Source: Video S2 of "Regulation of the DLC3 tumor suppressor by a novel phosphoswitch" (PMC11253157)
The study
DLC3 is a GTPase-activating protein that switches off Rho GTPases, which control the actin cytoskeleton. The authors study how DLC3 is targeted to membranes in cultured human MCF7 breast cancer cells, comparing GFP-tagged normal and mutant versions of the protein.

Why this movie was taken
It follows one representative cell division in cells carrying the K725E point mutant, which lacks GAP activity but is otherwise full length. Expression was induced with doxycycline for 24 h before live spinning-disk imaging. Left panel: GFP-DLC3 K725E alone (green). Right panel: merge of the same field, with GFP-DLC3 K725E (green), microtubules stained with the live dye SPY555-tubulin (red) and DNA stained with SPY650-DNA (blue); red over blue looks pink. Neighbouring cells are also in view and express the protein. The printed clock is hh:mm and runs from 00:00 to 02:25 over 30 frames, so about 5 min apart. Scale bar 10 µm.

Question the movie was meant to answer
Where is GAP-inactive DLC3 in a cell as it divides, and does its distribution change over time relative to the microtubules and DNA?

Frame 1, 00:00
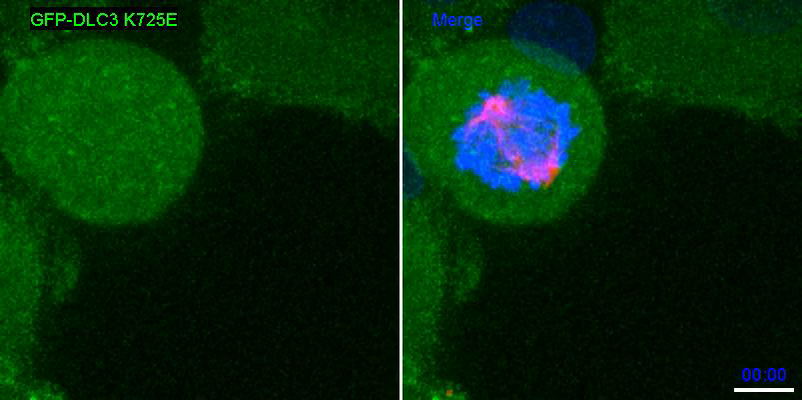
The cell is in prometaphase, building the spindle that will separate its chromosomes. SPY650-DNA shows condensed chromosomes in a ragged rosette with arms pointing outward, and SPY555-tubulin is concentrated at two poles on opposite sides of it, with fibres running between them. The chromosomes have not yet gathered into a single metaphase plate. The cell has also rounded up, while its neighbours stay spread and one shows a smooth interphase nucleus.

In other animal cells, rounding depends on active RhoA, which drives actomyosin tension at the cortex. After anaphase, RhoA is activated in a narrow equatorial zone to power the cleavage furrow, and cell contacts and adhesions are later rebuilt. DLC3 normally promotes GTP hydrolysis on Rho, switching it off, so where it sits determines where Rho signalling is limited. K725E cannot do this but keeps the rest of the protein, so the movie can test whether it still reaches membranes as the cell divides.

For now GFP-DLC3 K725E fills the rounded cell almost evenly, with fine speckle but no clear enrichment at the cortex, spindle poles or chromosomes. Most of it is therefore probably cytosolic at this stage, although a small membrane-bound pool could be hidden by the diffuse signal.

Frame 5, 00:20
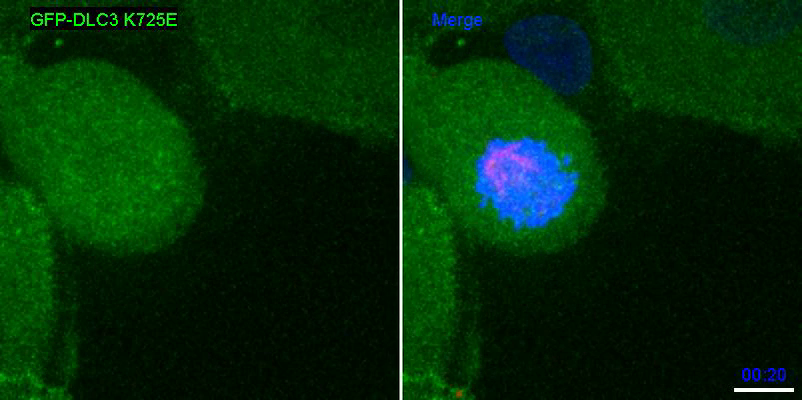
The cell is still in prometaphase or nearing metaphase, pulling its chromosomes inward; no anaphase separation is visible. The long arms that stuck out through 00:15 are drawn in by 00:20, leaving a tighter mass with only a few small pieces at its edge. Kinetochore-microtubule attachment and motor-driven congression probably drive this.

The two tubulin-rich poles become less distinct, and by 00:20 only one broad focus stands out on one side of the chromosomes. The spindle has probably tilted, putting one pole above or below the focal plane and turning the forming plate partly face-on. A focus shift could add to this, whereas true loss of a pole is less likely.

In the last five minutes the cell also becomes oval and the chromosomes sit nearer its free side, suggesting that the rounded cell is shifting against its neighbours. GFP-DLC3 K725E stays diffuse throughout, with no lasting enrichment at spindle, chromosomes or cortex, so chromosome gathering has not visibly recruited it.

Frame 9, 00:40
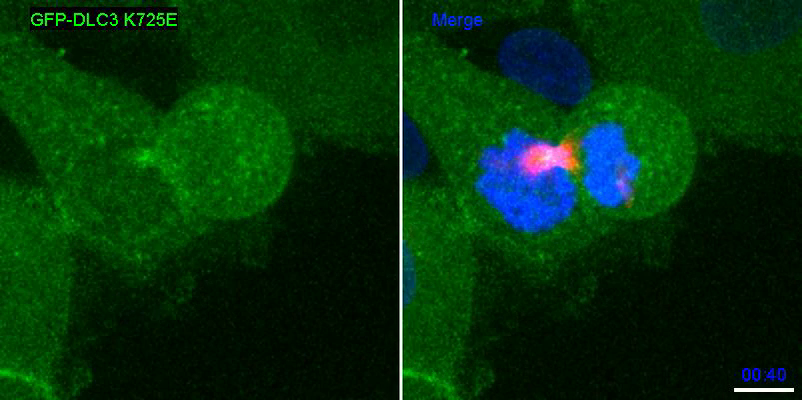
The cell passes through anaphase and is now in cytokinesis. Segregation has probably begun by 00:25: the in-focus chromosome mass shrinks to about 60% of its 00:20 area, a second, blurred SPY650-DNA patch shows beside it, and tubulin dims to a faint ring. This fits two chromosome sets separating largely along the viewing axis, as a tilted spindle would give, although a focus shift could also shrink and dim the signals. By 00:30 both masses are in view with tubulin packed between them, so anaphase onset most likely falls between 00:20 and 00:30.

From 00:30 an indentation deepens between the future daughters, and by 00:40 a boundary separates a round daughter from a flatter one. The interchromosomal tubulin narrows into a bridge, probably as the actomyosin furrow bundles midzone microtubules; a small tubulin patch beyond the round daughter's chromosomes is probably the old spindle pole.

GFP-DLC3 K725E now changes too: cytoplasmic puncta, possibly endosomes, become clearer, and a faint central focus at 00:30 brightens steadily to 00:40 where the tubulin bridge lies. The mutant thus accumulates at the division site without GAP activity of its own, although converging membranes could contribute. In other cells, active RhoA drives furrowing there.

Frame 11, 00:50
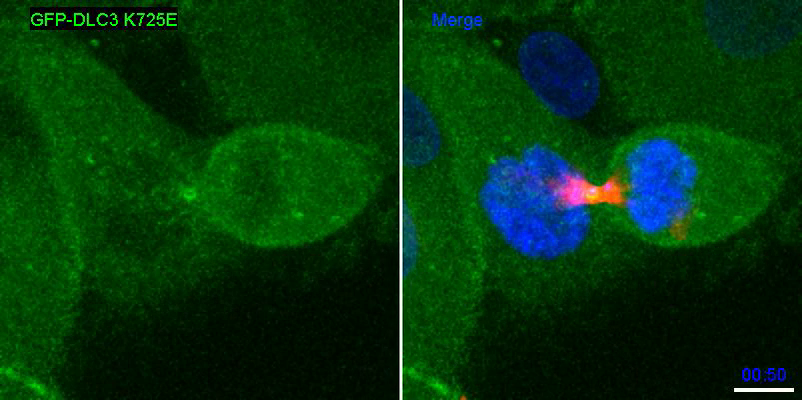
The daughters are finishing furrow ingression and entering telophase. The tubulin bridge narrows to a short waist about 3 µm across as the chromosome masses move apart, and their outlines become smoother and more lobed, probably because the chromatin is decondensing and the nuclear envelopes are re-forming. By 00:50 two small SPY650-DNA dots flank the bridge's middle, about 2.5 µm apart. They could be chromatin left behind between the daughters, or nonspecific dye.

GFP-DLC3 K725E stays at the division site and becomes more sharply organised. The focus at 00:45 is a compact, ring-like spot about 2 µm across by 00:50, overlapping the bridge waist. It could be a forming midbody ring seen obliquely, or membrane clustered there. Its persistence as the bridge thins makes specific retention more likely, and this retention does not need GAP activity.

The rounder daughter also draws out to a point away from its sister from 00:45, probably starting to re-spread and pull on the bridge. By 00:50 a thin GFP rim marks its periphery, while the chromosome region is darker. Some mutant DLC3 is therefore probably moving to the plasma membrane as the cell leaves mitosis, though flattening of the cell could sharpen the rim.

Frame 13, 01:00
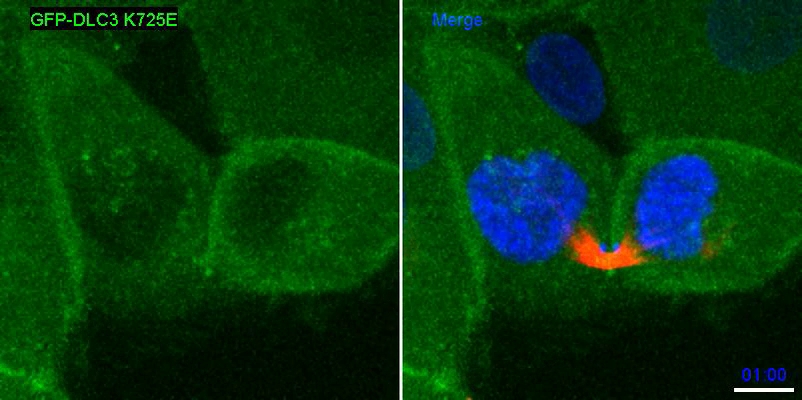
The daughters are spreading again and building a contact between them while still joined by the microtubule bridge. The rounder daughter elongates away from its sister, and the bridge bends and slides about 10 µm toward the free edge of the pair without getting thinner. Asymmetric furrowing, or daughters zipping together from the opposite side, could push it there. Abscission has not visibly begun.

GFP-DLC3 K725E now forms a continuous line along the daughter-daughter boundary, joined to the rim around the rounder daughter. In other epithelial cells DLC3 associates with adherens junctions, so it may be joining a new junction, though two apposed membranes would also look brighter. The division-site focus loses its ring shape by 00:55 and is only a small point beside the bridge at 01:00, weakening the case for stable midbody-ring retention.

Both nuclei become smoother and stay GFP-poor. Fine GFP puncta gather near them, beside the fading polar tubulin in the rounder daughter, possibly pericentrosomal endosomes.

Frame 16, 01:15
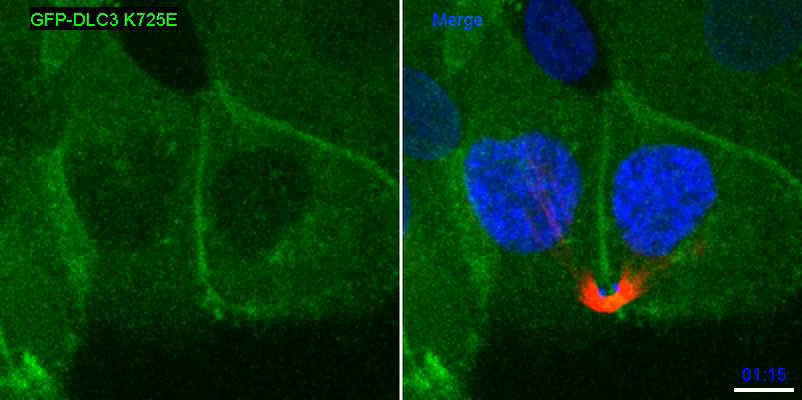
The daughters are turning their boundary into a long cell-cell contact while staying joined by the microtubule bridge. GFP-DLC3 K725E marks a contact that straightens and nearly doubles in length, mostly by 01:10, meeting the contacts with neighbouring cells at a sharp corner. The rounder daughter flattens and widens, and its GFP line stays crisp along neighbours but becomes broad and ragged at the free edge. This favours recruitment to cell contacts without GAP activity, although paired or upright membranes could also brighten the line.

As the contact extends, the bridge moves about 7 µm farther to the free edge and bends into a V, probably pushed by zippering. Its tubulin remains continuous, so abscission is not evident. Tubulin fibres extend past the larger nucleus, suggesting interphase microtubule regrowth. The smaller nucleus rounds out and expands by about a third in the focal plane, consistent with a re-formed envelope importing protein as chromatin decondenses.

By 01:10–01:15 GFP continues from the contact across the middle of the bridge, about 1.3–1.4 times its level over the bridge's arms, and ends in a small spot on the outer side. This may be a residual midbody-associated pool, or contact membrane running over or under the bridge. Perinuclear puncta become sparser. The two SPY650-DNA dots move with the bridge, staying 2–3 µm apart with one on each side of the contact, possibly trapped chromatin or nonspecific dye.

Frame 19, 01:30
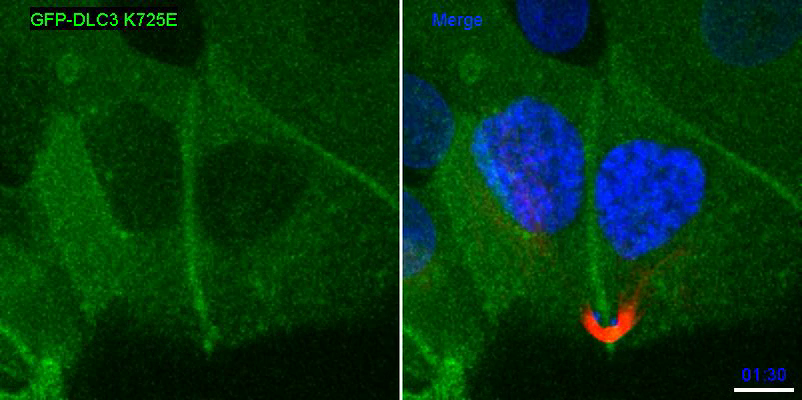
The daughters keep spreading and lengthening their shared contact, while the microtubule bridge still joins them at its free end. The bridge advances about 5 µm as the free edge moves outward, so spreading as well as zippering probably carries it. Its arms fold closer together, and the arm toward the larger nucleus is becoming the shorter one, but tubulin stays continuous around the bend, with no visible abscission.

GFP-DLC3 K725E remains along the whole contact and runs between the bridge arms and across the bend to a small spot just beyond it. The line broadens and softens by 01:30, as does the neighbour contact, so tilting membranes or a focus shift fit better than new recruitment. The ragged GFP at the free edge smooths out, perhaps as ruffling subsides.

The nuclei settle closer to the contact, and one tapers toward the bridge. This smaller nucleus keeps expanding and nearly matches its sister's area by 01:30. Fibres linking the larger nucleus's region to the bridge fade, while finer tubulin spreads beside that nucleus, suggesting an expanding interphase array. A GFP-rich wedge overlaps this nucleus, probably a neighbour sliding over or under it. The two SPY650-DNA dots stay one on each side of the contact, making random debris less likely.

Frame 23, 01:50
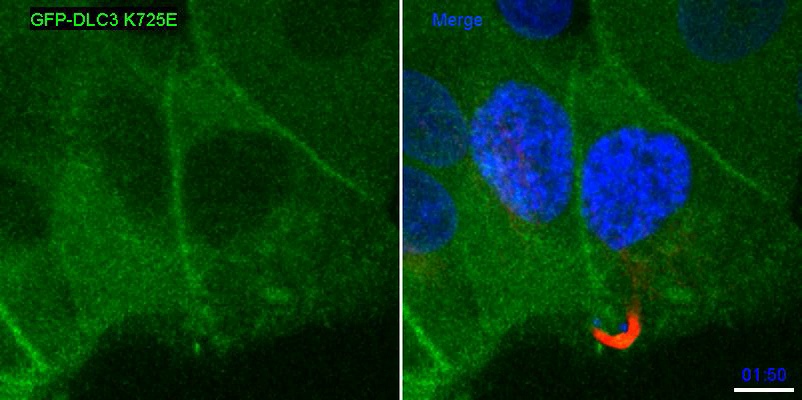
The daughters keep their contact while the microtubule bridge becomes lopsided, perhaps as one side begins to come apart before abscission. The arm toward the initially flatter daughter shortens from about 6 to 4 µm, gradually rather than in one step. The other arm stays longer and trails fine fibres to its daughter's tapered nucleus. In HeLa cells, bridge microtubules are cut on one side of the midbody first, well before the membrane cut (PMC10908825), but tilting of this arm out of focus could look similar. Tubulin remains continuous around the bend, so no cut is visible. One SPY650-DNA dot dims and drops back on the side of the shortening arm, so the pair's spacing grows from about 3 to 5 µm.

GFP-DLC3 K725E stays along the contact beside the nuclei, only slightly sharper by 01:50 and still broader than at 01:15, so its exact width says little about recruitment. Near the bridge the line breaks into faint patches, so this end is probably less organised. A GFP patch overlaps the bridge's bend, brighter than over its arms, and could be a midbody pool or a scrap of contact membrane; a tiny spot persists at the free edge. A new GFP patch near the other daughter's edge brightens by 01:40, then spreads and dims, possibly clustered endosomes or a membrane fold. The GFP-rich wedge over the initially flatter daughter's nucleus pulls back and blurs, consistent with a neighbour withdrawing. The two daughter nuclei now have similar areas.

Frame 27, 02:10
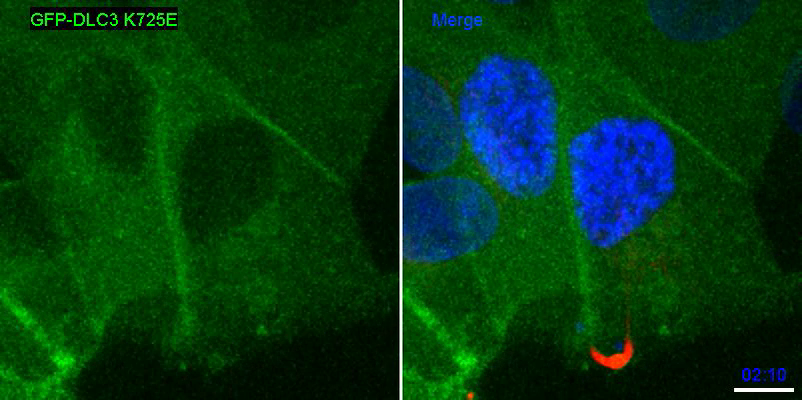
The daughters are dismantling the remaining arm of their bridge, leaving a compact, tubulin-dense core, probably the midbody. The fan of fibres toward the tapered nucleus thins steadily to a single thread by 02:10, and the opposite arm ends in a blunt tip. The core stays bright, so depolymerisation or severing of the flanking microtubules fits better than dye loss. This is a late step toward abscission, but membrane scission cannot be seen.

The core sits about 3 µm farther out, beyond the main free edge. One SPY650-DNA dot falls still farther behind near the contact while the other stays against the core, so the two no longer travel together.

GFP-DLC3 K725E becomes continuous toward the free end by 01:55–02:00, so the earlier gap was temporary; the line then broadens. A faint rounded GFP patch, about 2–3 µm across, also sits on the bend of the core, roughly 1.4 times the level over its arms at 01:55–02:05 and weaker by 02:10. Because the equally tubulin-rich arms lack it, dye bleed-through is unlikely. A small midbody-associated pool may therefore remain, though trapped cytoplasm or folded membrane would look similar; the contact still holds far more of the protein. The initially flatter daughter pulls its free margin inward, and a cell-free gap widens beyond its sister, probably through local retraction, yet the shared contact holds.

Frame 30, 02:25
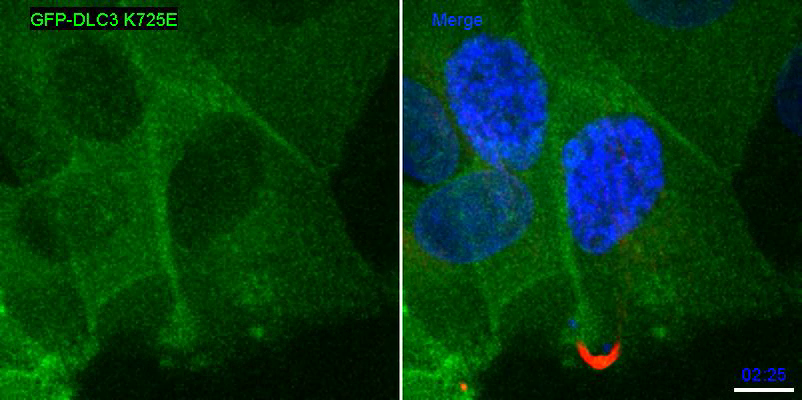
The daughters end the movie as interphase-like neighbours, with their tubulin-dense midbody core still at the free end of the contact. The core keeps its U shape, now with two arms of about equal length, while the last thread toward the tapered nucleus fades to a faint trace. That nucleus does not round up as the thread goes but becomes somewhat more elongated, so bridge tension is not clearly what shapes it; crowding by the adjacent cells may contribute. Fine tubulin fibres now show faintly around and across both nuclei, consistent with interphase arrays. Completed abscission cannot be established.

The sister nucleus moves almost 4 µm away from the free edge as a neighbour's nucleus slides about as far toward it, mainly by 02:20. The neighbour's nucleus overlaps the daughter's territory, suggesting that the cells are sliding over or under one another.

GFP-DLC3 K725E still marks the shared contact and flares at its free end, perhaps in a small lamella, while its faint patch on the core fades almost to the level over the arms. Overall, the GAP-inactive protein goes from diffuse in mitosis, through a division-site focus that peaks around furrow closure, to persistent contact localisation. Its own GAP activity is therefore dispensable for that localisation, although this movie cannot show whether normal DLC3 behaves the same.

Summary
The dividing cell separates its chromosomes, pinches in two and rebuilds contacts while GFP-DLC3 K725E redistributes. At 00:00 the rounded cell is in prometaphase, and by 00:20 the spindle has gathered its chromosomes more tightly, with the mutant diffuse throughout. Segregation has probably begun by 00:25, seen nearly along the spindle axis, and two masses are clear by 00:30. The furrow then compresses the midzone microtubules into a bridge by 00:40, where a GFP focus that first shows at 00:30 brightens; in the study's biosensor movie, active Rho concentrates at the furrow. The focus looks ring-like at 00:50 but shrinks by 01:00.

The daughters then re-spread, their nuclei smooth, and the smaller one expands to match its sister, while GFP-DLC3 K725E marks their shared boundary. By 01:15 this is a long contact, continuous with neighbour contacts, probably a maturing junction. The microtubule bridge is carried to the free edge and loses its flanking fibres unevenly from about 01:30, leaving a curved tubulin-rich core, probably the midbody, by 02:10. It persists at 02:25, so completed abscission is not shown.

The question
The movie answers clearly for the main pattern in this one cell. GAP-inactive DLC3 is diffuse in mitosis, without enrichment on spindle or chromosomes (00:00–00:25). It accumulates where the microtubule bridge forms (00:30–00:50), then marks the daughter-daughter contact (01:00–02:25). The nuclei stay GFP-poor. A weak GFP patch overlaps the bridge's middle later and fades by 02:25, so a small midbody pool may outlast the early focus. The protein's own GAP activity is therefore not needed for either localisation.

It answers only partly whether the protein is specifically recruited: paired or tilted membranes could brighten the signal, and no membrane or junction marker is shown. The study's companion movies help for the division site: GAP-inactive protein that also lacks the PBR, or carries S208/215D, shows no comparable bright, persistent focus on an equally clear bridge, so geometry alone is unlikely to explain it. In the movie of normal DLC3, the protein also collects at the furrow and stays on the bridge, but it rims the rounded cell before division, which this mutant does not. With one cell each, that difference cannot be assigned to the mutation.

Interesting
1. The daughters build a contact while still joined, and the bridge moves to its free end (00:55–01:30). Contact zippering may push it there, helped by spreading. The movement is certain, the cause only moderately likely. Imaging labelled E-cadherin while blocking adhesion or myosin would test it.

2. The bridge loses its flanking microtubules one side first, yet its curved core persists (01:30–02:25). This may be stepwise preparation for abscission; in HeLa cells the first microtubule cut is one-sided and precedes the membrane cut (PMC10908825). I am fairly confident of the asymmetry, less so of its cause, since tilt could contribute. Three-dimensional imaging with ESCRT-III and membrane markers, plus photobleaching across the bridge to test cytoplasmic continuity, would distinguish disassembly from scission.

3. Two SPY650-DNA dots flank the bridge's middle from 00:50, just after furrowing, and one lags from about 01:35 to stay near the contact. They could be trapped chromatin, which can delay abscission (PMC4855533), or nonspecific dye. Their early, symmetric placement makes random debris less likely, but confidence in chromatin is low. Labelled histone H2B and staining for lamin and ultrafine-bridge proteins, in control and K725E cells, would test this.

